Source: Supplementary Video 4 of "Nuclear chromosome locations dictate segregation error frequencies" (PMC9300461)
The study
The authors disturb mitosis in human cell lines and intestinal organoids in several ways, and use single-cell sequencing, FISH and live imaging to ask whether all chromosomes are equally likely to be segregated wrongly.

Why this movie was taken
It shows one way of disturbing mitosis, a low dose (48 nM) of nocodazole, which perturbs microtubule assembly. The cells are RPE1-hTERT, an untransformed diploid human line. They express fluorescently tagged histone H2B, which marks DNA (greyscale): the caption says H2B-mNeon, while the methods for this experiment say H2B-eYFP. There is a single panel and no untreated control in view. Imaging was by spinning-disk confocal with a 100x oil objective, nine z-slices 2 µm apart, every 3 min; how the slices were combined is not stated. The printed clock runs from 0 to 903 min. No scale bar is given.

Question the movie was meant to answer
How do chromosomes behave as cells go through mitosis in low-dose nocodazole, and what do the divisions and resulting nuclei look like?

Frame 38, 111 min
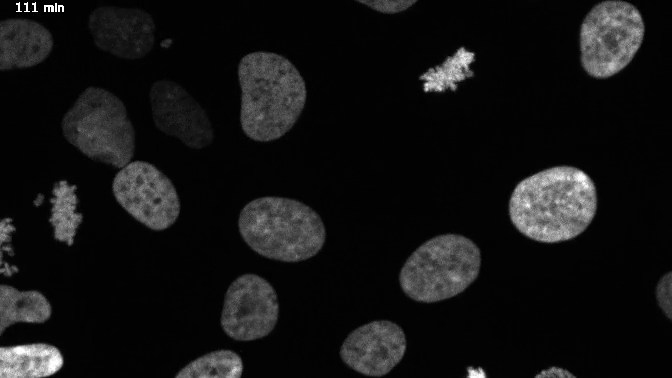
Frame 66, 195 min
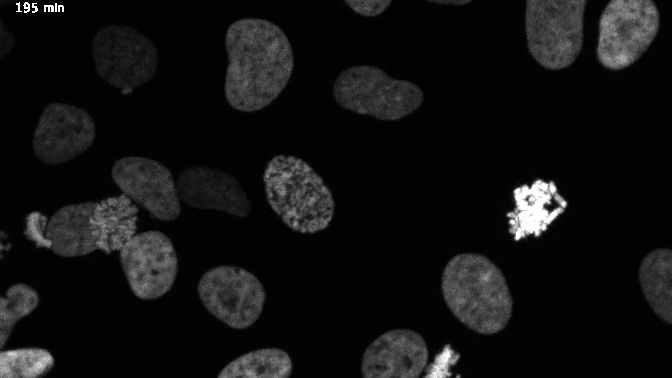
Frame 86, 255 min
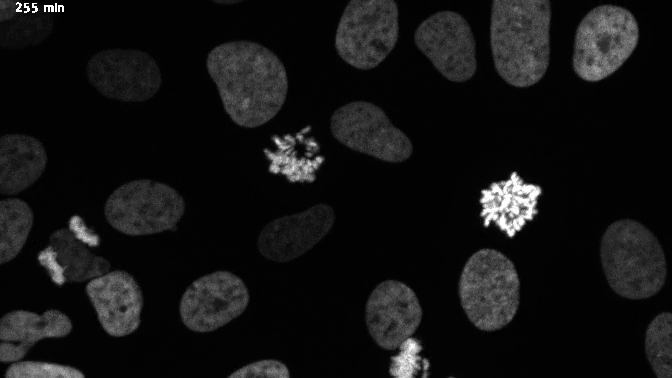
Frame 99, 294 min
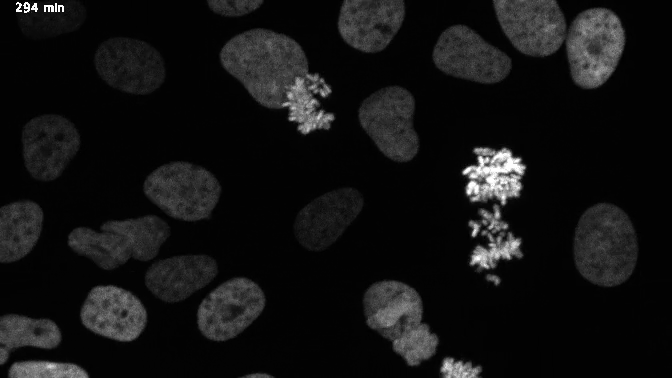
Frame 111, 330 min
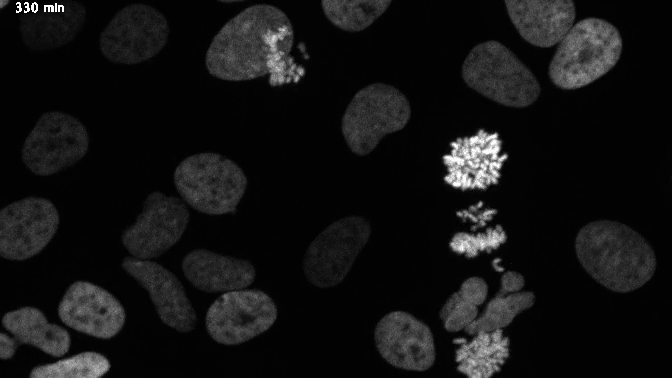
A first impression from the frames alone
The delay from last visible straggler to anaphase stays short however long the preceding arrest. Seen: the last visible outlier is gone at about 111, 225, 342, 350 and 618 min, and anaphase is seen at about 126-129, by 249, 360, 366 and 627 min. The delay is thus roughly 10-25 min although total waits run to hours. Established: anaphase follows the last kinetochore attachment by tens of minutes in other vertebrate cells. Inference: the checkpoint switches off on a nearly fixed schedule even after a long drug arrest. The last chromosome to congress then has little time to correct merotely and could be the one that trails, as in the near-right (129 min) and right-edge (627 min) cells. The notes treat alignment and lagging separately and do not link straggler identity to laggard identity.

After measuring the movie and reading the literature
Short wait after the last chromosome aligns
In a weak microtubule drug, 9 of 11 dividing human cells in one movie separated their chromosomes about 12-24 minutes after the last visibly stray chromosome joined the plate (two of the nine less certainly), while two cells seen face-on did not fit, so the movie agrees with ordinary checkpoint timing but does not prove a fixed delay.

The tests that would settle this claim could not be run: only three arrests can be timed from mitotic entry, no checkpoint marker is present, and the straggler cannot be followed once it joins the plate.

A cell should not separate its chromosomes until the last has attached to the spindle. The first reader noticed that in weak nocodazole anaphase follows soon after the last stray chromosome joins the plate, however long the wait before. In 9 of 11 mitoses scored, the interval is 12-24 min. The five named cells give 15, 18, 15, 12 and 21 min; one given time was wrong, as the right-edge straggler has gone by 606 min, not 618. Four added cells give 15, 12, 24 and about 15. No relation to time in mitosis is detected (rho 0.24, p = 0.54), but six of nine arrests are only minimum values.

Several measurements go against it. One cell divides 84 min after its last visible outlier, and another shows none from about 645 min yet is still in mitosis at 903. Both are face-on, where a chromosome near a pole could be hidden, though none is seen. In two of the nine, a faint body or an attached bump could shorten the interval to about 6 min. 'However long the arrest' is therefore stronger than the data allow.

Three untreated cells wait about 5-12 min after visible alignment, and one MPS1-inhibited cell starts anaphase unaligned. The likeliest explanation is checkpoint release followed by a roughly constant time to degrade cyclin B and securin. That cause is inferred.

The second claim, that the last chromosome to align trails, is untested. Of the nine cells, four show trailing material or a bridge, three divide cleanly and two are unclear. The cell whose single straggler was followed longest divides cleanly. The source paper addresses a broader link: misaligned chromosomes in low nocodazole often mis-segregate (Extended Data Fig. 3g,h), and slow polar chromosomes err most (Fig. 3). I found no last-alignment-to-anaphase interval in what I read; Fig. 1 and Extended Data Fig. 4 remain unopened.

A near-fixed interval after the last attachment is, from memory, a classical PtK1 result; my searches did not retrieve it. I judge this a partly confirmed, expected observation of low interest.

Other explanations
1. Selection: 'last straggler well followed' favours side-on cells that soon divide; both face-on cells were left out by the first reader. It may make much of the apparent constancy (about 15%). Against: in the left-edge cell an outlier persists for over two hours without anaphase.
2. The interval does change with arrest length (slippage, adaptation, cohesion fatigue). The slope interval still allows about 0.08 min per min, and most arrests are lower bounds; about 15%.
3. The 84-min and >255-min cells are true exceptions rather than hidden polar chromosomes. For hidden: both are face-on, and fragments appear at anaphase in the first. Against hidden: no stray chromosome is actually seen. Not separable here (about 30% true exceptions, inference).
4. Focus or bleaching hides a dim last chromosome: possible for left-edge, unlikely for near-right and lower-edge, where the piece is followed into the plate.

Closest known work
Nearest paper opened: PMC9300461, the source (passages, two figures, peer review). Same movie and the link from misaligned to mis-segregating chromosomes; the delay measurement was not found. What is left as new is only a hand-scored interval in nine cells.
Abstract or opening only, not opened: PMC4169584 (attachment of the final chromosome satisfies the checkpoint); PMC6359495 (delayed alignment raises missegregation in cancer lines; a check, a later read failed for lack of calls); PMC10035514 and PMC9066052 (misaligned chromosomes as a source of missegregation).
From memory, not retrieved: Rieder and colleagues 1994, PtK1 cells, anaphase about 23 min after the last kinetochore attaches whatever the earlier wait. It is a lead only; searches in checks did not return it.

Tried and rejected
Automatic counting of detached pieces was usable in only 2 of 8 crops, so cells were scored by eye. Linking stragglers to laggards by position was rejected: the plate rotates and the chromosome merges. The dim right-hand cell left the frame undivided. The two face-on cells were kept out of the mean, which favours the claim, and are reported as not fitting. PMC6359495 could not be read, and Fig. 1 and Extended Data Fig. 4 could not be opened (call limit).

